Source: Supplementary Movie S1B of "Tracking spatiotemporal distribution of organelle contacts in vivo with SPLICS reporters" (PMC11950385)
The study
The authors use SPLICS, split-GFP reporters that become fluorescent where two organelle membranes are close together, to follow four kinds of organelle contact over time in zebrafish neurons, Drosophila wing neurons and mouse NSC-34 motor neuron-like cells.

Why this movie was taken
It belongs to the zebrafish time-lapse set, in Rohon-Beard mechanosensory neurons of living, anaesthetised embryos about 24 h after fertilization. By the order of the matching figure panels, it should show the short-range lysosome-mitochondria reporter (SPLICS-S-P2A LY-MT); the movie itself has no label, so the contact type is not certain. Green is the reporter signal. The construct also carries cytosolic DsRed, not seen in these frames. Single panel, confocal, 63x objective, raw images. The methods give 3-6 s between frames for 2 min in total; the exact interval of this file is not stated. No clock or scale bar is visible.

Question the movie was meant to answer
Do the contact signals along the axon change position over time, and if so, how far, how fast and how many of them?

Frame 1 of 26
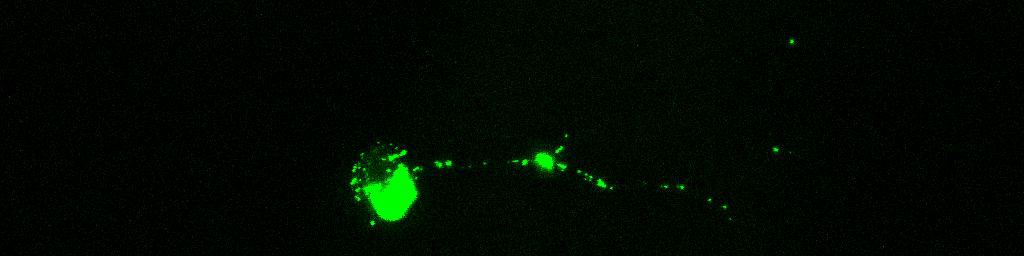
A Rohon-Beard neuron, the embryo's early touch sensor, keeps its cell body in the dorsal spinal cord and sends long axons, one of them out to the skin. Kinesin and dynein carry mitochondria and lysosomes along the axon's microtubules, and the two organelles can tether to each other, which in other cells helps regulate mitochondrial division and exchange of calcium and lipids. SPLICS places one GFP fragment on each organelle, and fluorescence appears only where the membranes, probably lysosomal and mitochondrial here, come within roughly 10 nm. Because split GFP matures slowly and separates poorly, a two-minute movie mainly tests whether existing contacts are carried along, less whether new ones form.

At the start, contacts are concentrated in the cell body, where a saturated mass probably reflects crowded organelles, though overexpressed or accumulated reporter could contribute. Separate puncta rim a dimmer region, possibly the nucleus. Along the neurite, contacts are discrete and uneven: a pair lies just outside the soma, and smaller puncta continue distally. A large bright cluster sits where a short row of puncta diverges, probably a branch point or varicosity where organelles collect. Two isolated distant spots may belong to a branch whose shaft is invisible without DsRed. One frame cannot tell moving from anchored contacts.

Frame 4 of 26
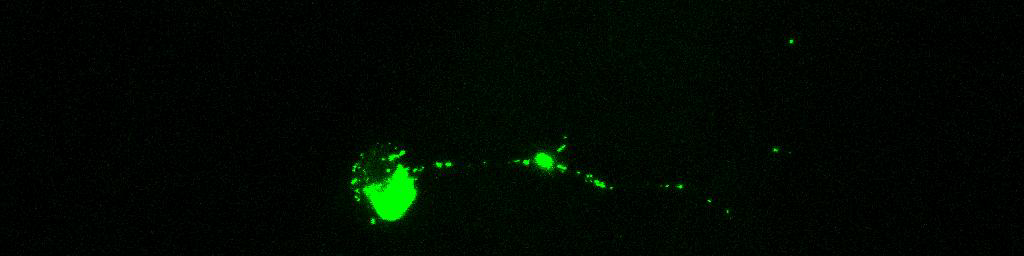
Most contacts stay where they were over these few frames (roughly 9–18 s at the stated rate), which suggests that the paired organelles are mostly docked or held by crowding. In human neurons, axonal mitochondria and lysosomes also become less motile while tethered (PMC7985376), so stillness may partly come with the contact itself. The pair just outside the soma, the large cluster at the presumed branch point and the two isolated distant spots all hold position, so tissue drift is negligible.

Against that fixed pattern, two contacts advance outward. One near the distal end of the visible neurite creeps along in small steps of the same direction, by about one and a half to two of its own widths. At the soma exit, the outermost member of the small group also moves away from the cell body, by a similar distance, and so stretches the group. Because both keep their signal as they shift, tethered pairs are probably being carried together, perhaps by kinesin; the distances are still too short to rule out local wobble. Just beyond the branch point, small puncta also rearrange beside a brighter cluster, without sustained travel. The fainter outermost spot fades, but it was near the detection limit, so contact loss cannot be inferred.

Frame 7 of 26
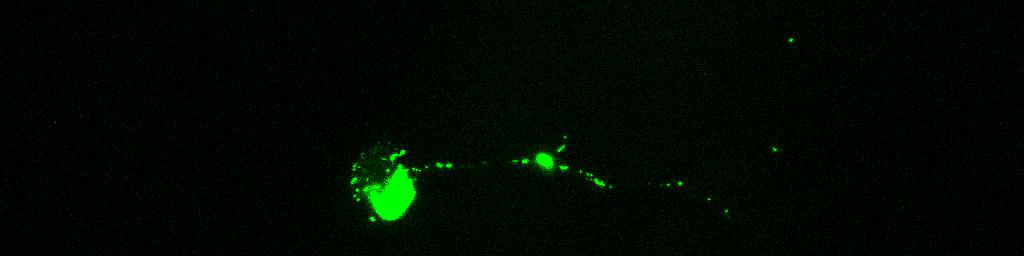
Over another 9–18 s or so, most axonal contacts remain parked, including the pair outside the soma and the branch-point cluster, which favours docking or crowding over continuous transport. At the soma exit, the small group strings out into a row, and its outermost punctum advances away from the cell body in every frame, by only about its own width. That consistent direction hints at slow motor-driven carriage of a joined pair, though its neighbours hardly move. An uninterrupted kinesin run would probably cover much more distance in this time.

Farther out, the inner of two neighbouring contacts edges toward its partner, which makes no headway along the axon. In the stretch before these two, a very faint contact also creeps outward, so slow outward carriage may not be confined to the soma exit. The most distal contacts make no net progress. The small puncta beyond the branch shuffle into a neater row, probably local jostling. In the soma, one shoulder of the saturated mass changes shape back and forth; shifting organelles or focus could cause this, so it is not evidence of contacts forming or separating.

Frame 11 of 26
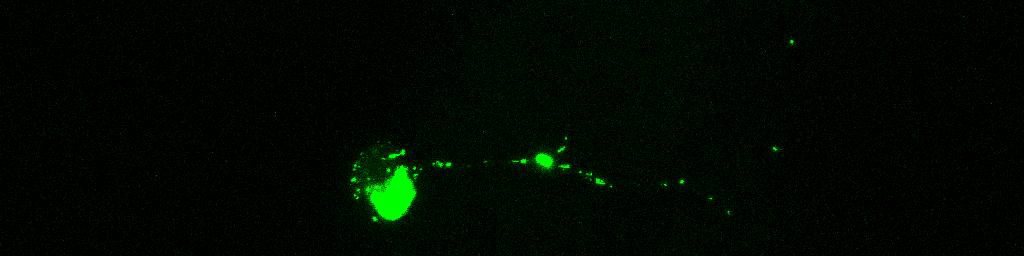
A single contact leaves the soma-exit group and travels outward along the axon. Over roughly 12–24 s it moves about twice its own width, barely advancing at first and then taking larger steps, until it lies almost against the inner member of the parked pair. Staying visible while speeding up in one direction fits a tethered organelle pair carried outward by kinesin, after slow release from docking or crowding, better than random wobble. This strengthens the earlier hint of transport, although without a label for each organelle the motor is a guess. The reason it nears the pair is unknown, and the two have not clearly fused or docked.

The contacts left behind gather into two stationary spots, so release is selective. Farther out, the very faint creeping contact advances a little more and then drops below detection, so where it goes is unknown. The distal contact that had seemed to approach its neighbour now lies farther from it; it may have reversed, or a faint adjacent contact may have brightened. The branch-point cluster stays anchored, while the outermost neurite contacts shift too little to separate from drift.

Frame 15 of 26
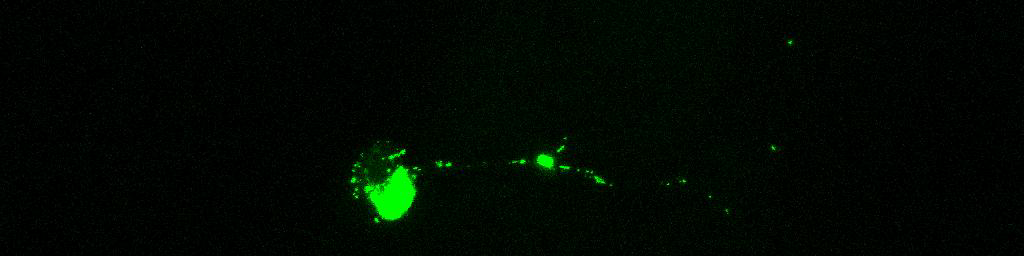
The outward-moving contact slows beside the parked pair. It covers the last gap in small, shortening steps, then overlaps the pair's inner member by the last two frames, while the outer member holds still. A motor-carried organelle pair has probably reached a place where others are already docked. In Rohon-Beard axons of older zebrafish larvae, stationary mitochondria do act as roadblocks at which moving ones slow or pause (PMC6579510). At this resolution, overlap cannot distinguish organelle fusion from two contacts lying side by side.

Farther along the axon, the inner of the two neighbouring contacts edges slowly toward the soma for three frames, then a contact of similar brightness lies closer to its partner again in the last one, and a faint one remains where it had been. Probably one contact shuttles out from a faint parked companion, as opposing motors or a loose tether would allow, though a swap in brightness between two contacts would look the same. Neither reading is directed transport.

In the soma, an elongated chain of contacts thins and bends, perhaps along a flexing mitochondrion. The branch-point cluster stays anchored.

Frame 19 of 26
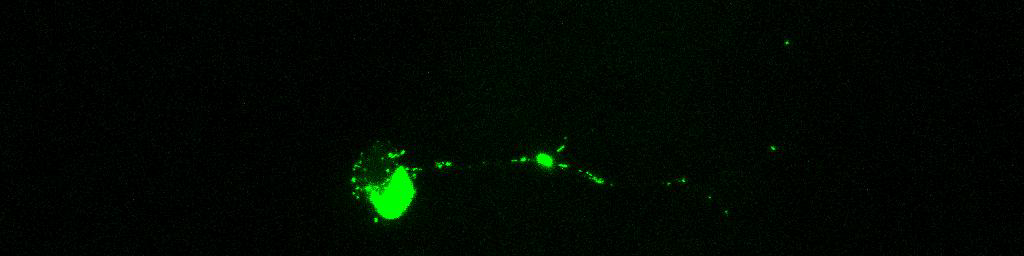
The arriving contact and the parked pair keep rearranging rather than locking together. From the frame after they overlapped, a small separate contact appears on the far side of the pair's inner member, in the gap before the outer one, and stays there through the last frame. Probably the newcomer squeezed past the inner member by about one spot width and was halted by the outer member, as at a roadblock; it may instead have nudged a resident contact forward. Either way, the inner part now resolves into two or three small spots, so organelle pairs lying side by side fit better than complete fusion.

Elsewhere, contacts are mostly parked, so outward travel is brief and selective rather than steady traffic. At the soma exit, the remaining contacts bunch near the cell body, then string out again into a short row late in the interval. Some may be starting another outward run, but they have also shuffled this way without leaving.

The most remote isolated contact shifts about its own width in one direction, mainly late, while its neighbour barely moves; slow carriage or local tissue movement could explain this. The inner distal contact now holds position, and the branch-point cluster remains anchored.

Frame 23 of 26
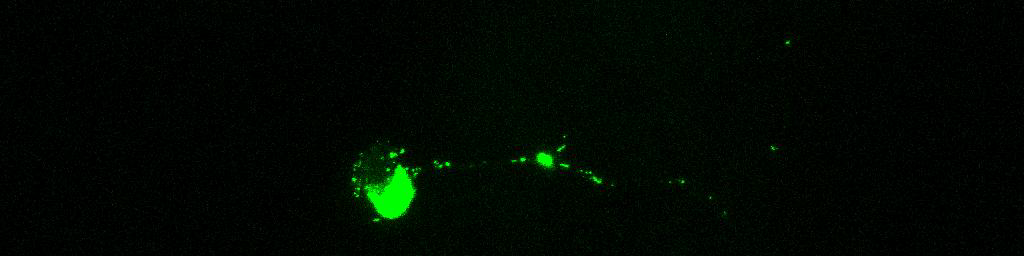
Part of the docked cluster now turns back toward the soma. The small contact on the far side of the pair's inner member disappears into it in the first step. The soma-facing part of the cluster then edges inward in each of the last three frames, until it stands clear of the inner member by about one spot width; the outer member hardly moves. If this is the newcomer, it has reversed and come back about two spot widths, which would suggest that dynein has taken over from kinesin after a pause. A resident contact or a flexing mitochondrion being drawn inward is also possible. Separate, moving spots weaken the idea of complete fusion.

No new outward run follows. The row that had strung out at the soma exit draws back into a compact group, so that stretching was shuffling rather than departure. This group may sit where organelles wait to enter the axon, but only one contact has left it so far.

Farther out, the inner of the two neighbouring contacts edges toward its partner by less than its own width, again without travelling. Below the soma, one round contact becomes elongated in place, probably an organelle turning or reshaping. The branch-point cluster remains anchored.

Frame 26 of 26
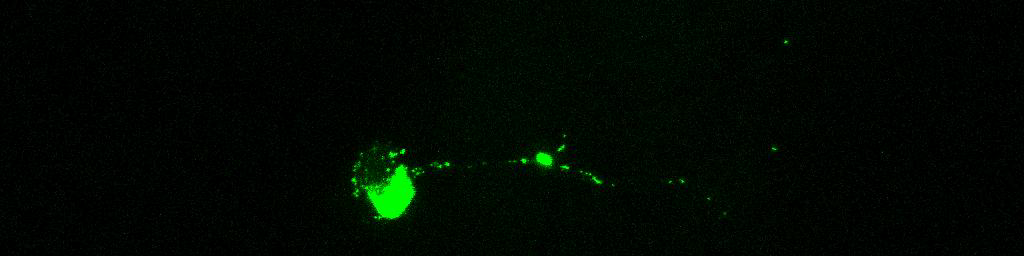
The inward movement beside the parked pair continues and then stops. The faint contact facing the soma retreats by about another spot width over two frames, so its creep since it drew clear of the pair's inner member adds up to nearly two widths; in the last frame it halts and spreads into a dim, stretched row, while the outer member stays put. If this is the contact that arrived earlier, its docking is reversible and a dynein-driven pull is likely, though a flexing or lengthening mitochondrion would look similar. The group at the soma exit also spreads slightly outward in the last frame, too briefly to count as a departure.

The most remote isolated contact keeps shifting in tiny steps, by less than its own width, while its isolated neighbour shows no matching drift. That favours slow local movement of this organelle pair over whole-tissue motion. Below the soma, the elongated contact dims and breaks into small spots against the saturated mass; organelle reshaping or a focus change could do this, so division is unproven.

Overall, this neuron showed one clear, short outward run, followed by a probable slower return, among mostly stationary contacts. Without a confirmed interval or scale, its speed cannot be stated.

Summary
A Rohon-Beard neuron supplies its long sensory axons with mitochondria and lysosomes by motor transport along microtubules, and the organelles can tether to each other. SPLICS marks these close appositions, here probably lysosome-mitochondria. At 3-6 s per frame, the 26 frames span about 75-150 s.

Contacts crowded the soma and dotted the axon, with a large cluster at a presumed branch point, and most stayed parked throughout. From about frame 3 one contact drew away from the soma-exit group, slowly until frame 9 and then faster, and it reached a parked pair by frames 12-14 (about 33-78 s), probably as a tethered organelle pair carried by kinesin. In frames 16-19 a small contact sat beyond the pair's inner member, probably the newcomer after squeezing past. From frame 20 it was gone from there, and the soma-facing part of the cluster crept back toward the soma until frame 25 (about 72-144 s). Elsewhere, contacts jostled or wobbled, as expected for loose tethers or opposing motors. The slow-separating reporter may itself stabilise contacts (PMC5988678), so contact lifetimes cannot be read from this movie.

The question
The movie answers partly. Contacts can change position, but few do: one made a clear directed run outward, and the same contact or a neighbour later moved back, against roughly a dozen or more nearly stationary axonal contacts. A second, very faint contact crept outward by about two spot widths in frames 1-10 before it was lost, and one distal contact advanced by up to two widths in frames 1-4 and then stalled. The clear run covered three to four spot widths, about one-fifth of the soma's width, between frames 4 and 12 (24-48 s). The return covered nearly two widths between frames 21 and 25, or three if it began on the far side of the inner member. This movie has no scale, but if it shares the magnification of either sibling movie that carries a scale bar, the run is about 2-3 µm at roughly 0.04-0.13 µm/s, an estimate rather than a measurement. Active mitochondrial runs in Rohon-Beard axons of older larvae average about 0.6-0.8 µm/s (PMC6579510), so this contact probably moved in short bursts or against resistance. Faster travel can be captured at such frame rates: in a sibling movie (S1A) a long structure covers about 2.6 µm per frame. Merging puncta, missing scale and the uncertain reporter identity prevent exact counts, speeds or assignment to one contact type.

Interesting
The presumed branch point holds the largest axonal cluster, which never visibly disperses. It could be a docking site supplying local energy and degradation, or accumulated reporter; position is certain, function is not. DsRed would confirm the branch, and separate organelle markers plus photobleaching would test exchange.

The travelling contact slowed where others were parked, the cluster split, and part of it turned back. This fits a roadblock: in these axons, mitochondria passing a stationary one tend to pause (PMC6579510). Syntaphilin, which anchors mitochondria in mature zebrafish retinal axons (PMC6751374), might hold the parked pair. Confidence is high for arrival, moderate for the return movement, and low that the same contact returned. Photoconverting single mitochondria and disrupting syntaphilin would test it.

The most remote isolated contact crept about one and a half of its own widths across the movie, mostly after frame 11. Its isolated neighbour and the outermost neurite contact shifted the same way between frames 11 and 16, which points to tissue or axon stretching, but the neighbour later drifted back while the remote contact did not. Slow carriage may therefore add to a shared movement. Membrane and skin markers imaged for longer would separate them.

